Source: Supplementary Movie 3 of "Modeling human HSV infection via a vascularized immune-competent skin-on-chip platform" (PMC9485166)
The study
The authors build a small perfused device from primary human skin cells: a keratinocyte epidermis on top, a collagen dermis containing fibroblasts, and, within the collagen, microchannels (designed at 100 µm across) lined with dermal microvascular endothelial cells. They infect the epidermis with HSV and study immune cells and an antiviral drug supplied through the channels.

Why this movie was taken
It follows neutrophils live in a chip whose epidermis was infected with HSV-1 strain K26 (a GFP-tagged virus). Neutrophils freshly isolated from healthy human blood were perfused through the microvessels about 1 h after infection. This is a single bright-field, greyscale view with no fluorescence, so neither virus nor cell type is marked by colour. The printed counter runs from 00 to 240 over 61 frames, about 4 units per frame; its unit is not printed (probably seconds). The time since perfusion began and the scale are not given. No label in the frames identifies the vessel wall, lumen or dermal side.

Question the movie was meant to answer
How do perfused neutrophils behave at and around the microvessel wall when the epidermis is infected?

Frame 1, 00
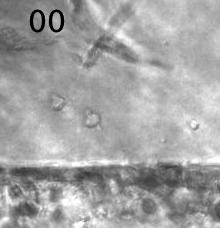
The infected skin is calling in neutrophils, and the endothelium lining the microvessel is the gate they must pass. HSV-1-infected keratinocytes can release chemokines such as IL-8, measured at 12 h in a keratinocyte line (PMC11599041); in inflamed vessels generally, endothelial selectins and ICAM-1 then slow and hold neutrophils, which crawl on β2 integrins and squeeze through or between endothelial cells into the matrix. This chip tests whether human neutrophils do so when only the overlying epidermis has been infected, about an hour before perfusion.

The straight edge is probably the channel wall seen side-on. The crowded, granular side would then be the vessel, with endothelium and perfused cells overlapping, and the smooth side the collagen dermis, where elongated, crossing processes look like fibroblasts. Within that gel lie two roundish, slightly irregular cells and a smaller, brighter body. A pale, blurred disc of similar size beside the cell farther from the wall is probably a third cell out of focus. These cells may be neutrophils that have already left the vessel, since blood cells were supplied only through the channels, but rounded fibroblasts or detached cells are not excluded without a marker.

No cell is clearly caught crossing the wall, and a single still cannot separate crawling from resting cells, so recruitment may already be under way.

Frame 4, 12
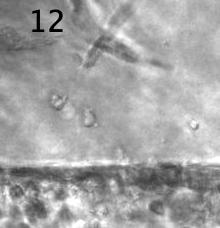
The two rounded cells in the collagen are alive and actively remodelling, which strengthens the case that they are neutrophils already out of the vessel. The one nearer the wall narrows and shifts by nearly a quarter of its width, drawing its thin tail into a small knob behind it. This fits a polarised cell, with actin pushing the front and myosin contracting a uropod. Its neighbour becomes lobed and extends a short protrusion but hardly travels, while the small bright body stays put. If the clock is in seconds, such rapid reshaping suits neutrophils far better than fibroblasts, whose long bodies stay still.

At the wall, a small bump grows steadily into the gel, already visible by 04. It may be a neutrophil's leading edge starting to cross, though an endothelial protrusion or a cell entering focus could look similar.

On the crowded side, the deeper cells shift the same way by about half a cell width, mostly between 08 and 12, while a cell near the wall barely moves. Moving fluid in the lumen probably nudges the deeper cells, so they are not firmly held.

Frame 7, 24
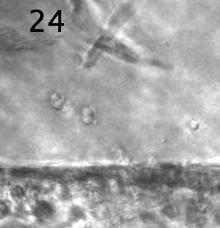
The crowded side now separates cells that follow the fluid from one that scarcely does. Several dark, rounded cells shift along the channel together, swing back and then shift further the same way, while a cell closer to the wall barely moves. Such shared reversals suggest loose cells pushed by pulsing fluid, with the steadier cell perhaps adhering to endothelium or lying in slower flow. This supports this side being the lumen.

At the wall, the bump broadens and reaches further into the gel, now ending in a rounded lobe, while the dark border beside it stays put. A neutrophil pushing its actin-rich front through the endothelium would look like this, but no cell body is seen passing through, so an endothelial bleb remains possible.

In the collagen, the cell nearer the wall advances about a quarter of its width away from the vessel, its knob trailing behind as a uropod would. Its neighbour folds its protrusion back against the body without travelling, so the two are not moving in step.

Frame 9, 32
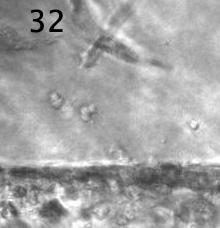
The cell nearer the wall is changing how it probes the collagen. Its compact body bulges on the side away from the vessel, then divides into two lobes, while a small knob still trails toward the vessel. Competing actin-driven protrusions would do this: migrating neutrophils often split their front and later keep one branch. Its centre shifts only slightly away from the wall, so this is mostly reshaping. The neighbour narrows and barely travels, and the elongated fibroblast-like cells hold their form.

At the wall, the protrusion spreads sideways along the border rather than reaching clearly deeper. A neutrophil front flattening beneath the endothelium could do this, but no cell body has followed, so endothelial ruffling remains possible.

In the lumen, the large dark cell again swings back slightly before moving further along the channel, consistent with pulsing fluid. The steadier cell near the wall follows with a smaller shift in the same sense, so slow flow near the wall may explain its behaviour without the adhesion I suggested.

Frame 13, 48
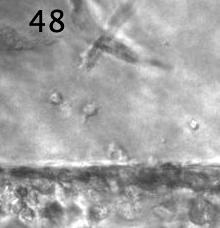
The cell nearer the wall settles its two-way probing and commits to a direction away from the vessel. Its two lobes merge into one broad front, the body edges forward by less than a quarter of its width, and the rear knob draws out steadily into a thin tail trailing toward the vessel side. This is what a neutrophil does when one actin-rich front wins while its uropod lags in the collagen; myosin should next pull the tail in. Its neighbour withdraws its lobes and rounds up in place. The fibroblast-like cells keep their positions, but a thin flap at one end of one folds in, so they are slow rather than inert.

At the wall, the protrusion swells into a rounded, sharply outlined body on the gel side, with a short finger reaching deeper. That favours an emerging neutrophil over an endothelial ruffle, though the passage itself is still unseen and a large bleb is not excluded.

In the lumen, the pulses die away after about 36 and the large dark cell stays nearly put. One rounded cell still slips about its own width along the channel, mostly between 40 and 44, so it moved independently of its neighbours. With so little flow to resist, staying put no longer shows that a cell is held.

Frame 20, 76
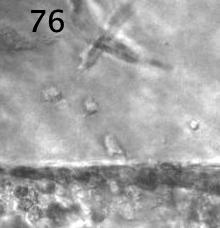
The body at the wall now behaves like a neutrophil leaving the vessel, which makes an endothelial bleb unlikely. Its finger widens into a blunt front, and the rounded body stretches into a column pointing deep into the collagen, its narrow rear still touching the border. Actin is probably driving the front while the rear stays caught at the endothelium or its matrix, as seen in neutrophils finishing transmigration elsewhere. The dark border shows no gap, and the passage through it remains unseen.

Ahead of it, the cell nearer the wall shifts slightly further from the vessel and shortens its tail to a stub, as expected if myosin is contracting the uropod. Its neighbour first stays round, then from about 64 spreads a broad, ruffled front on the side away from the vessel, so its rounding was a pause, not quiescence.

In the lumen, one large cell fades from view, perhaps leaving focus, while a small cluster largely stays together.

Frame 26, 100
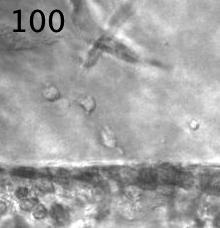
The emerging neutrophil has now let go of the vessel wall, so the last step of its exit is visible even though its passage through the endothelium was not. Its body advances by more than half its width into the collagen while its broad rear tapers to a thin tail, which stretches back toward the border and then pulls clear as a small knob, with gel now between knob and wall. Rear adhesions, probably integrin-based, seem to yield last, as myosin contracts the uropod; in mice, CD31 signalling helps the uropod detach from the outer vessel wall (PMC10431918). If the clock is in seconds and the cell is about 10 µm wide, it moves at roughly 15–20 µm/min, fast but plausible for a neutrophil. The border looks unbroken behind it.

The middle cell makes only slight net progress but reorients, growing a pointed protrusion sideways toward its neighbour while keeping a short spike toward the vessel. The neighbour withdraws its ruffled front and rounds up again, so that front was another abandoned probe. The unequal progress argues against the gel simply drifting.

In the lumen, the deeper cells creep on together by about a quarter of a width in the same direction as before, while the cell nearest the wall does not shift. The deeper ones probably ride a slow residual flow, and the near-wall cell is the better candidate for adhesion.

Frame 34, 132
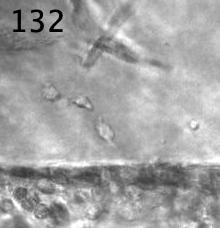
The neutrophil that left the vessel is now moving through collagen on its own, away from the wall. It advances by about half its width, its front narrowing to a point, while the rear knob draws into a straight, thin tail that follows and then shortens. Actin probably extends the front as myosin retracts the uropod, and the border behind it still shows no gap.

The middle cell turns its sideways probe into a new polarity. From about 112 its triangular body lengthens, the spike toward the vessel is absorbed into a blunt rear, and by 132 it points toward its neighbour, having shifted roughly a third of its width. The neighbour only roughens its outline in place. The three cells now lie in a loose line, perhaps sharing a collagen track or neutrophil-released signals such as LTB4, though the epidermis's direction is unknown and chemotaxis is unproven.

The fibroblast-like cell that folded in its end flap now extends a thin process there, a reminder that resident cells remodel too. Farther along the vessel wall, a faint stub appears on the gel side from about 128.

In the lumen, the deeper cells creep forward slightly and then begin to ease back. With the fluid almost still, their small movements say little about adhesion.

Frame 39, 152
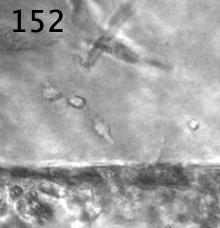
The middle neutrophil completes its turn and moves toward its neighbour. Its rear point retracts by about 144, then the body rounds into a compact oval, having shifted about a third of its length. Myosin contraction probably pulls in the uropod; contact or signalling between the two cells is possible, but their apparent closeness could hide a difference in depth. The neighbour blurs slightly in place, so its shape is harder to read.

The newly emerged neutrophil advances by about a third of its width and becomes a teardrop, its rear thickening into a straight tail still pointing toward the vessel. From about 144 the tail tip stays nearly put, so it may be snagged on collagen, although the body keeps moving.

Farther along the wall, the stub lengthens steadily from about 136 into a thin spike reaching into the gel. It may be another neutrophil's first probe or an endothelial filopodium.

In the lumen, the deeper cells reverse: they ease back and then, between 148 and 152, jump backward together by about half a cell width, opposite to the earlier pulses. The cell near the wall is carried back a little too, so it is not firmly fixed. A change of flow direction explains this better than crawling. An elongated cell by the wall barely moves and is a better candidate for adhesion.

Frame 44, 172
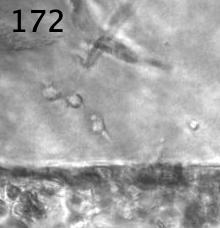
The newest neutrophil in the collagen keeps moving outward by building a new front while its rear still drags. Its body gains roughly a third of its width away from the vessel, and from about 164 a small round bud grows ahead of it, while the tail narrows to a taper still pointing back at the wall. Actin or a pressure-driven bleb could form that bud; in dense collagen, neutrophils often probe for a gap before squeezing the nucleus through.

The middle cell rounds up and creeps closer to its neighbour. A thin dark link now seems to join them, which could be contact or overlapping depths, and the neighbour roughens its outline without travelling.

The spike farther along the wall lengthens a little more and its outer end thickens, but it brings no cell body with it. A slender endothelial extension becomes as likely as a crossing neutrophil.

In the lumen, the deeper dark cells continue to drift backward together by about a third of a cell width, and another dark mass comes into view farther along, consistent with the reversed flow carrying it back. The elongated cell by the wall stays put but shortens and blurs, so it remains probably held, perhaps rounding or tilting out of focus.

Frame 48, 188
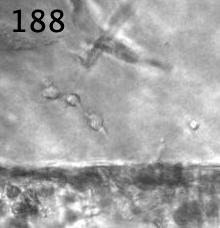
The newest neutrophil turns its exploratory bud into a working front and begins to free its rear. The bud merges into the body by about 180, and the cell then broadens and extends a narrow point toward the middle cell, its front gaining roughly half a body width. The tail shortens, and its tip follows away from the wall, so the snag I inferred is probably yielding as myosin contracts the uropod.

The middle cell stays compact and creeps only slightly toward its neighbour. Faint thin links now appear along all three cells, consistent with contact, a shared collagen path or retraction fibres, though overlapping depths could also produce them. The neighbour keeps ruffling on its side away from the vessel without travelling, so it may be probing a tight spot in the matrix.

The spike farther along the wall persists with no cell body following. In the lumen, the dark cluster rearranges and the mass farther along shifts further into view, fitting loosely held cells nudged by flow.

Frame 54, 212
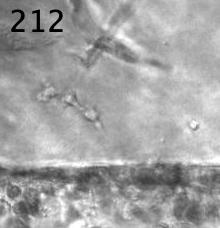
The three neutrophils now form a loose file, and the leading one makes its clearest move so far. From about 200 it pushes a broad lobe forward, away from the cell behind it and roughly parallel to the wall, and its body follows by about a third of its width. Its older ruffles fade, as expected when actin assembly shifts to one front.

The newest neutrophil advances about half its width toward the middle cell, narrowing as its tail gathers into a knob with a fine tip: an elongated cell probably hauling its uropod through a tight path. The middle cell hardly travels but draws out a point toward the newcomer, and by 204–212 the two appear joined. A shared collagen track, contact or LTB4 relay all remain possible.

Farther along the wall, the spike fades from its outer end back to a short base by about 212. The bright speck that stays ahead of it is not its tip, since the speck was there before the spike grew. A strand that extends and withdraws without a cell body fits an endothelial filopodium or a retracted probe better than a crossing, though loss of focus could add to the fading.

In the lumen, the backward drift has stopped, and a small forward shift begins at 212. The dark mass resolves into two adjacent cells.

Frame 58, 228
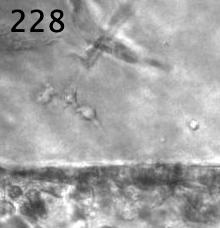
The newest neutrophil finishes a step by pulling its rear in, as expected when myosin contracts the uropod. The knob behind it merges into the body by about 224, leaving a fine tail still pointing toward the vessel, and the stretched cell becomes broad and compact as its centre advances about a third of its width toward the middle cell.

The middle cell withdraws the point it had drawn out, and the apparent bridge between them shortens and fades. That favours a transient protrusion or brief contact over a stable link. It now holds thin spikes on the side away from the vessel but hardly travels, and looks smaller, perhaps partly through leaving focus.

The leading cell narrows and reshapes without further clear advance, so its recent push was brief.

No new crossing appears at the wall, where the spike's base has also faded. In the lumen, the deeper cells move forward again, in their original direction, by up to half a cell width, while the rounded cell nearest the wall stays in place. The deeper cells probably follow the fluid, and the near-wall cell may be adhering or lie in slower flow.

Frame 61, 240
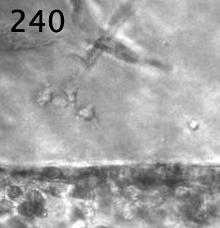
The newest neutrophil ends its step by absorbing the last of its tail: the fine strand toward the vessel shortens and has almost disappeared by 240, as expected if its remaining rear adhesions let go and myosin pulls the membrane in. Its front briefly splits into small fingers at 232, then the point toward the middle cell withdraws and the body rounds with little net advance, so it is probably pausing between steps.

The middle cell spreads its spikes into a forked front away from the vessel. The pale, rounded patch between it and the leading cell becomes clearer. A similar patch has lain beside the leading cell since the start, so this is more likely the same out-of-focus cell returning toward focus than a new lamella or bleb, though the patch was too faint to follow throughout. The leader reshapes without travelling.

Beneath the border, an oval body becomes clearer, either a cell pressed against endothelium or an endothelial nucleus. No new crossing appears.

Overall, the movie supports one neutrophil's emergence and stepwise migration through collagen, but without an uninfected comparison it cannot show that infection caused it.

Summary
Neutrophils leave blood by sticking to endothelium, squeezing through it and pulling themselves through tissue, with actin pushing the front and myosin retracting the rear. Infected keratinocytes can release chemokines that may trigger this. Here, two probable neutrophils, and a blurred third, already lie in the collagen at 00. From about 04 to 48 a bump at the wall grows into a rounded body. It stretches into the gel by 76, and its rear lets go by 100. The cell then keeps advancing while its shape cycles: a drawn-out tail at 132–172, a new front by 188, and a pause with the tail nearly absorbed at 240. From its emergence it travels roughly three cell widths, about 11 µm/min if the clock is in seconds and the cell 10 µm wide. The middle cell splits its front, turns and approaches the leading cell, which mostly probes with smaller net movement. The fibroblast bodies and a small bright body stay put, so the gel is not simply drifting, although one fibroblast end remodels. In the lumen, the deeper cells pulse forward until about 32, creep on to about 112, fall back with a jump at 148–152, and drift forward again from 212. They mostly ride the fluid, while some cells at the wall move much less.

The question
Partly answered. Neutrophils probably leave the vessel and crawl through the dermal collagen, extending and withdrawing fronts as they go. The clearest evidence is one cell emerging at 32–76, detaching by 100 and lying free in the gel at 132, 188 and 240. Its passage through the endothelium is hidden, so the route, between or through endothelial cells, is unknown. Rolling and firm adhesion are not resolved: shared flow explains most lumen movement, and cells that stay put in nearly still fluid need not be attached. Cell identity is inferred from behaviour. Without an uninfected chip, and with the epidermis's direction unknown, the movie cannot show that infection caused the exit or that the cells move toward virus.

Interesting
First, from about 212 to 240 the newcomer passes over the positions the middle cell held at 00–32. Neutrophils may share a collagen path or follow LTB4 from cells ahead; in tissue they are said not to need predetermined paths (PMC9038224), which favours a chemical cue or chance. The overlap is clear, its cause uncertain; image collagen by reflection and block the LTB4 receptor BLT1.

Second, the border looks unbroken at 100–132, soon after exit. Endothelium may reseal quickly, or overlap may hide a gap. In the companion movies, dextran stays in the endothelium-lined channels but spreads into the gel without endothelium, so a leak could be tested: label VE-cadherin and perfuse dextran during exit. Confidence is low.

Third, a thin strand grows from the wall from about 128, reaches its full length near a speck already present at 00 by about 184, and is gone by 224, with no cell body following. It could be an endothelial filopodium or a neutrophil probe that retracted; label endothelial membrane. The pale patch beside the leading cell, present from 00, shifts in the cells' general direction and may be a fourth neutrophil out of focus. Confidence is moderate to low; label neutrophils and image in depth.

